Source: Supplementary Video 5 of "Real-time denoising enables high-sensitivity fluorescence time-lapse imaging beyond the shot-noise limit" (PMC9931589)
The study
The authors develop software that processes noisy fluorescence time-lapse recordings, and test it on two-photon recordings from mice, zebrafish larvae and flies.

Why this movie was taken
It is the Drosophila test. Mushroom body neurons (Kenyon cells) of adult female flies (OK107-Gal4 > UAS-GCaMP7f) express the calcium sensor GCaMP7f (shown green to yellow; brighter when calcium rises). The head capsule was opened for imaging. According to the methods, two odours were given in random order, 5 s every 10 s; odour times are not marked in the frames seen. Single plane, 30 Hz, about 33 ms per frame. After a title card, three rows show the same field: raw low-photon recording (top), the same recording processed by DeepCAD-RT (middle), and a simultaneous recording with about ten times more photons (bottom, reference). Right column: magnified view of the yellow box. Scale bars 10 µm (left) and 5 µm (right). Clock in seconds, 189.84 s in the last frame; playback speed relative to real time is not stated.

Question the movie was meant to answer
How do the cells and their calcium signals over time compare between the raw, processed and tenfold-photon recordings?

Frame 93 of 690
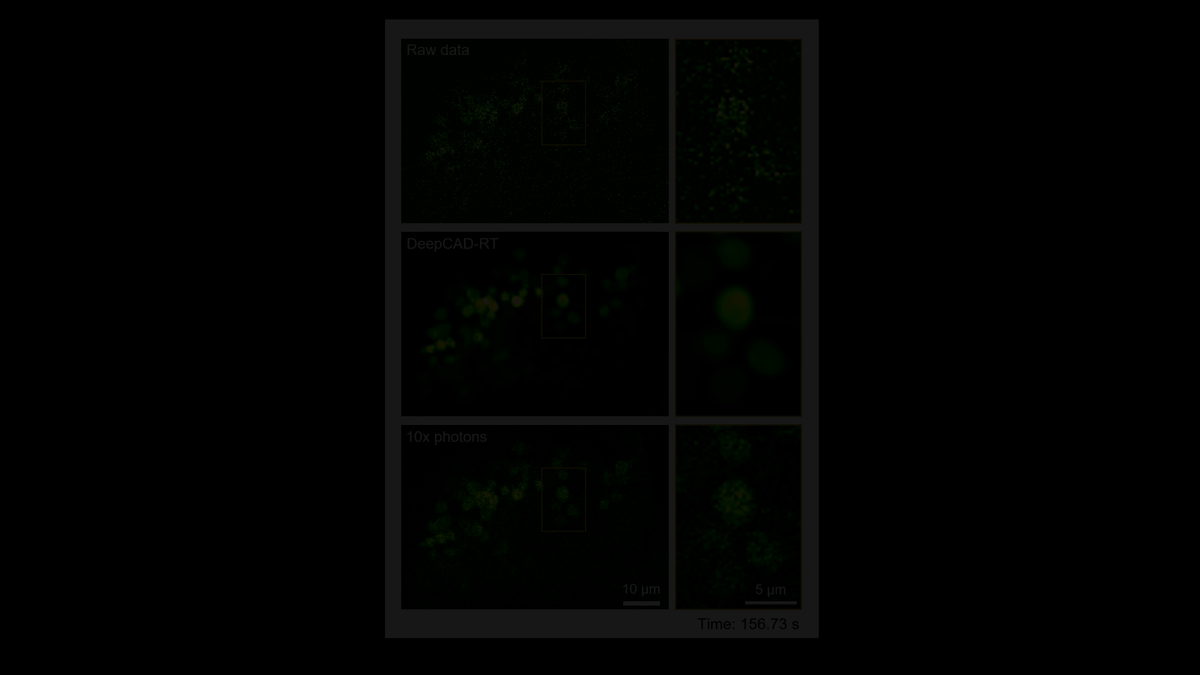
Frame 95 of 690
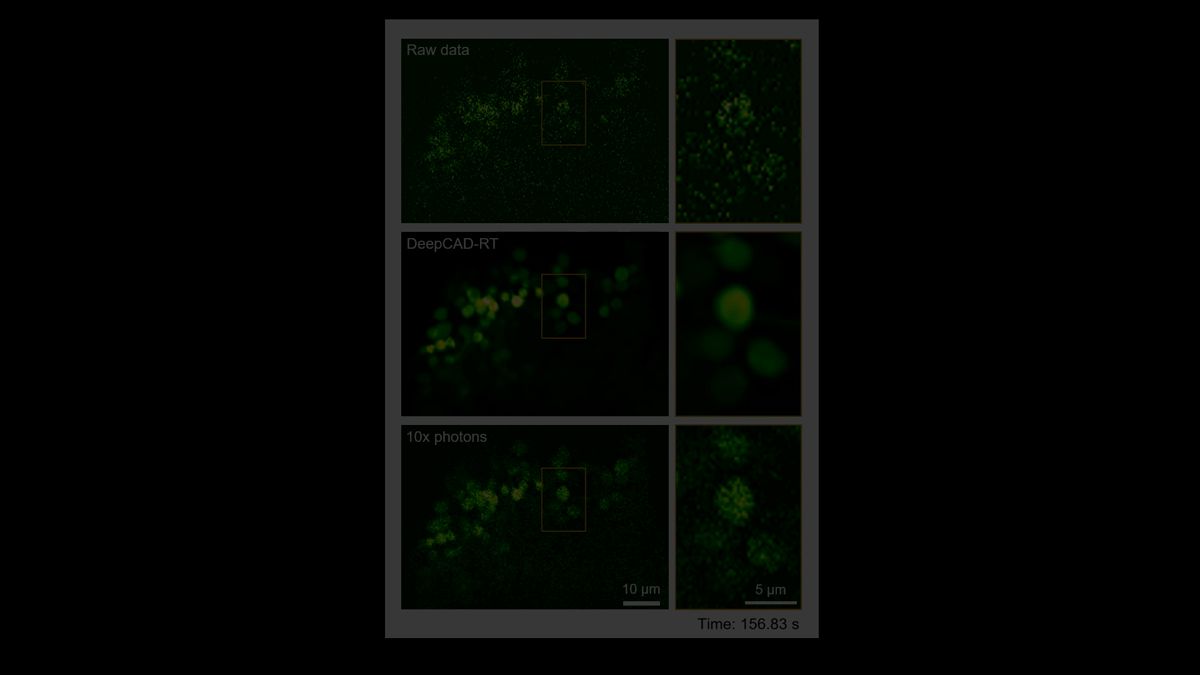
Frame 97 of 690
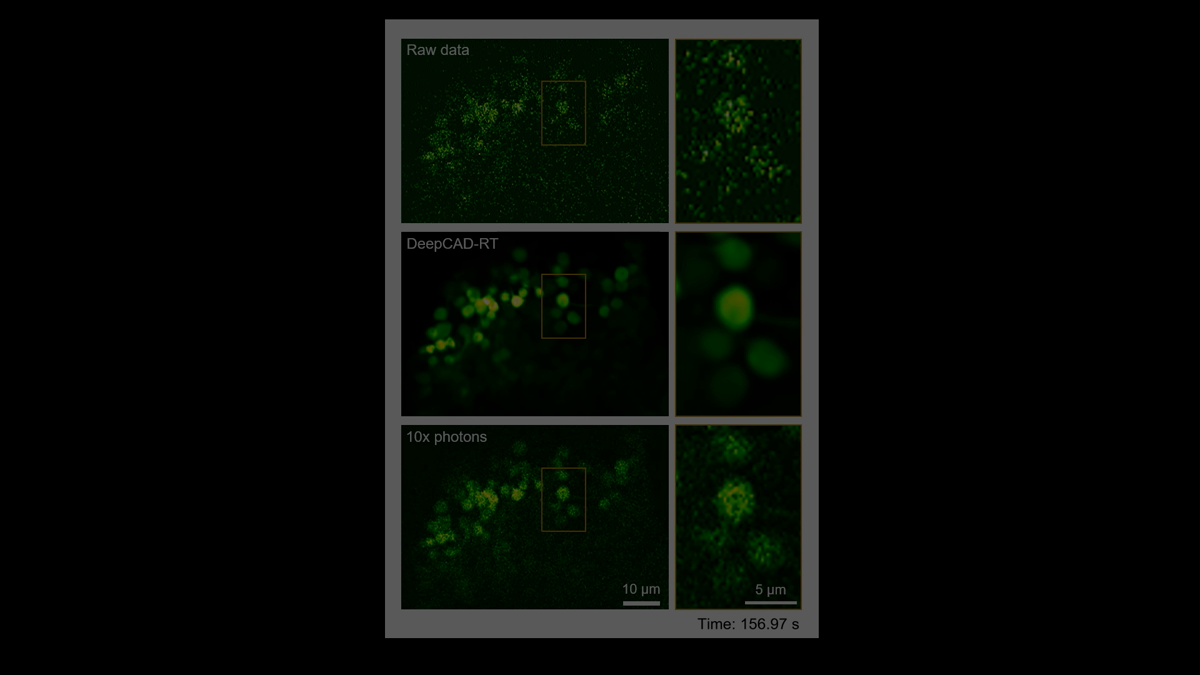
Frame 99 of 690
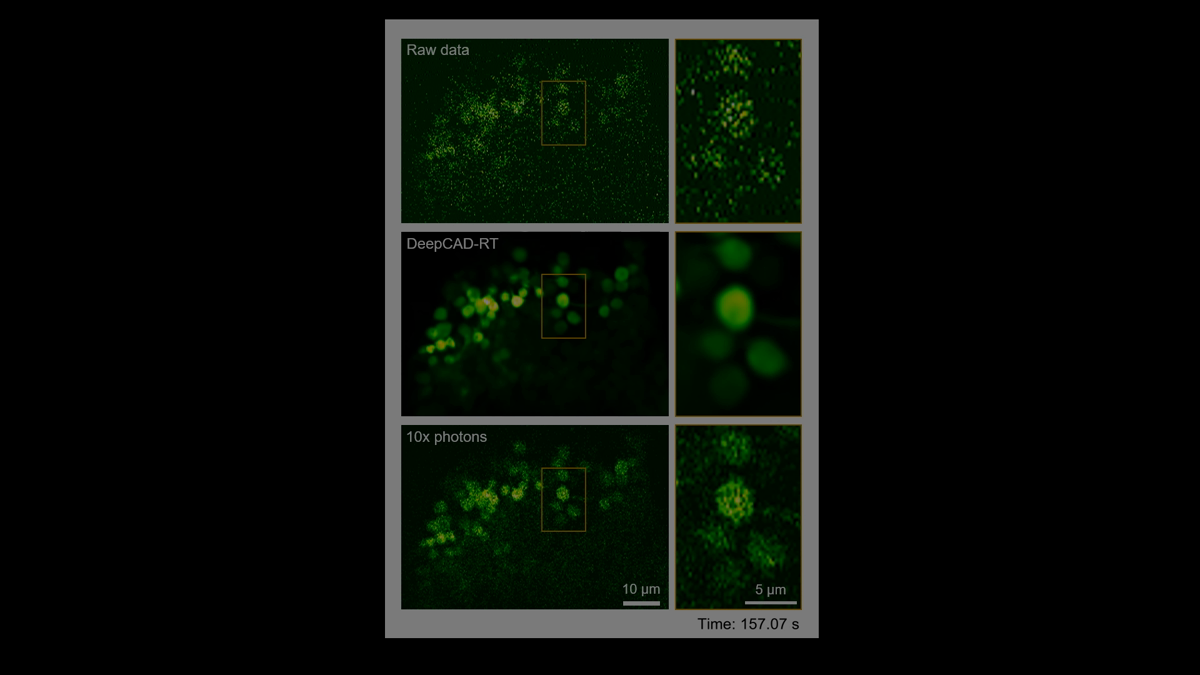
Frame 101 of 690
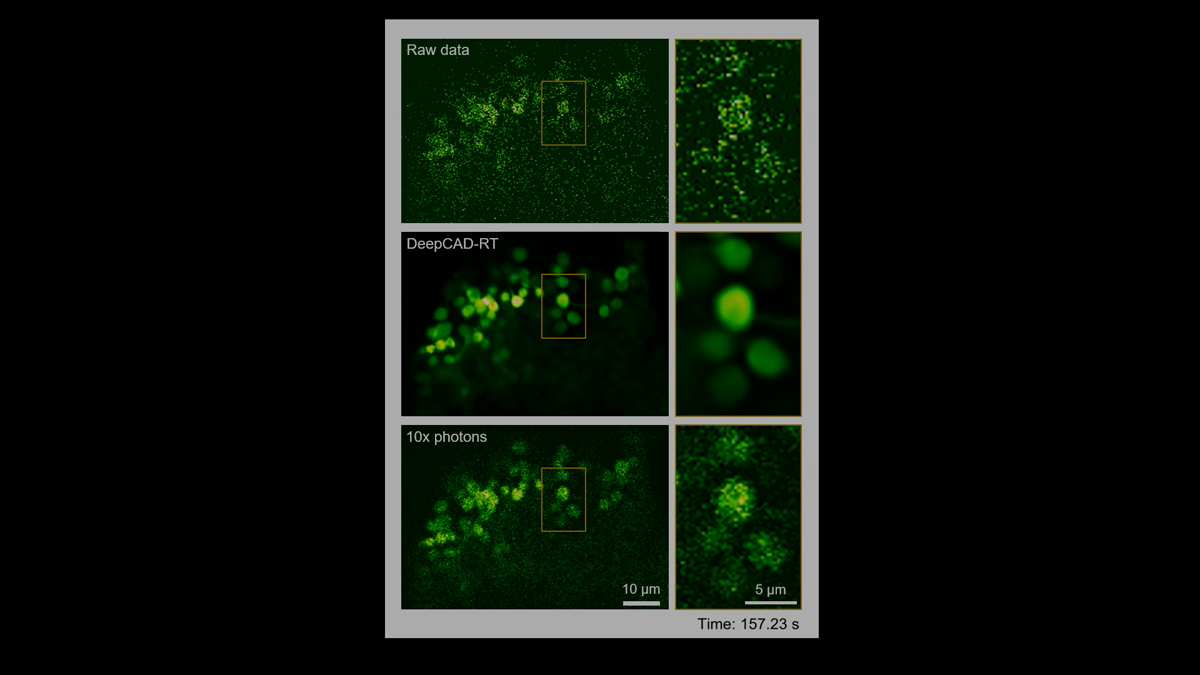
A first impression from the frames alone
The bright population may partly consist of cells that latched on earlier. Seen: the clip begins at 156.73 s with many steadily bright somata. In 33.1 s two nearly invisible bodies join them, and the notes record none leaving. Inference: if turning on is common and turning off is rare, some steady brightness differences are not sensor content or focus but stored history, either a prolonged odour trace or a slow build-up of cells losing calcium control under imaging. Two events are too few to give a rate, so this is a hypothesis.

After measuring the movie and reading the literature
Two fly memory neurons brighten and stay bright
In a fly's smell-memory centre, 2 of 47 tracked positions go from dim to bright over about three seconds and stay bright for the remaining 17-20 seconds, but whether the other bright cells were ever dim cannot be told from this clip, and slow focus drift could explain the one earlier example in the paper's figure.

The hypothesis that the bright Kenyon cells partly latched on earlier is not tested by this movie. It needs counts from time zero, odour and laser-power controls, a red marker and a depth check; none can be run here. The available counts give it little support.

Seen: two dim bodies turn on. A rises between 169.9 and 172.9 s, B between 165.0 and 168.4 s, and both stay up for the remaining 17-20 s. They are present in raw, processed and tenfold-photon rows, and their neighbours do not follow. Six brief jerks move the field in almost the same way each time. A hardly changed at the jerk before its onset but brightened strongly at the five after it, so it was not a bright cell waiting nearby in depth in that direction; B gives no clean answer.

Against a one-way build-up: of 29 positions bright at the start, 22 stayed within 10%, six faded by more than 10%, one rose and none halved. Across 47 positions, seven rose and seven fell by more than eight units; without A and B the mean change is slightly negative. No fast step off was found at the higher thresholds, but two on events in one fly give no rate. The same detector finds sustained falls in both zebrafish movies.

Figure 2f offers one hint. A cell in the boxed region is absent at 17.87 s, present at 145.43 s and brighter at 273.00 s, and by position it matches a steady cell in the movie. But that cell brightens at the jerks, so it is focus-sensitive, and the central cell's profile shrinks slowly in the movie. Slow axial drift is a slightly better explanation than calcium for this cell. Two other bodies bright in the figure's full frame are dark in the movie, which speaks against rare turning off, if they are not focus changes too.

Inferred, not shown: A and B are long calcium rises. Their cause, whether odour after-response, spontaneous activity or light damage, is untested. Long responses in Kenyon cell bodies are known; in PMC5960692 (opened) many outlast 20 s after the odour under the same driver. What remains new is only the idea that such switching accumulates over minutes, which I put at 0.12. The source paper shows Figure 2f without comment, and A and B are not mentioned in the passages and supplement text read. The complete recording, said to be public, with traces from time zero and a depth check, would decide it.

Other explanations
Slow axial drift: for Fig. 2f's cell about 55%, because (160,49) is focus-sensitive, the central cell shrinks in both the movie and the figure (by eye), the lower cells dim, and axial width is 3.5 um. For the slow fades about 65%; slow change correlates only weakly with jerk response (rho 0.30, p 0.04 in the 10x row; rho 0.23, p 0.13 in the processed row; n 45). For A under 5%; for B about 10%.
Odour-triggered prolonged response as cause of A and B: about 45%. Odours were given and such responses are published; but the onsets are 4.9 s apart, odour times are unmarked, and the 0.1 Hz search was inconclusive.
Loss of calcium control or photodamage: about 30%. Slow rises without fast decay fit; no swelling or field-wide rise was seen by eye, A fluctuates and B sags slightly; no power control.
Spontaneous activity: about 20%, not excluded.
Denoiser or display artefact: under 2%.
All bright cells latched on earlier: under 5%; Fig. 2f already shows several bright bodies, though the time of its full frame is not stated.

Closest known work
PMC5960692 (opened, passages read): Calcium in Kenyon Cell Somata as a Substrate for an Olfactory Sensory Memory. Same: OK107-Gal4 GCaMP imaging of Kenyon cell bodies; prolonged responses, many outlasting the 20 s recorded after the odour; off responses rare in somata. Different: GCaMP6f, confocal, 10 s odours with known times, 2 min between recordings. What is left as new is only the untested idea that standing brightness in one continuous recording is partly accumulated switching. Seen as search results, not opened: PMC5476701 (trace conditioning), PMC4208781 (rising endogenous fluorescence as photodamage marker), PMC4128758 (multiphoton phototoxicity in fly embryos). Searches gave no direct match for latched Kenyon cells.

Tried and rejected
The first whole-panel drift estimate was locked by the fixed yellow box and redone. Rejected for A and B: lateral drift, denoiser artefact, neighbour bleed-through, jerk onset. Focus rejected for A by the jerk test, not cleanly for B. A net population gain was tested and not found beyond A and B. The 10 s rhythm search was inconclusive. Two bodies bright in Fig. 2f's full frame, near (106,81) and (236,52), look dark in the movie: this speaks against rare turning off, but it was matched by eye, the frame's time is unknown, and focus is not excluded.

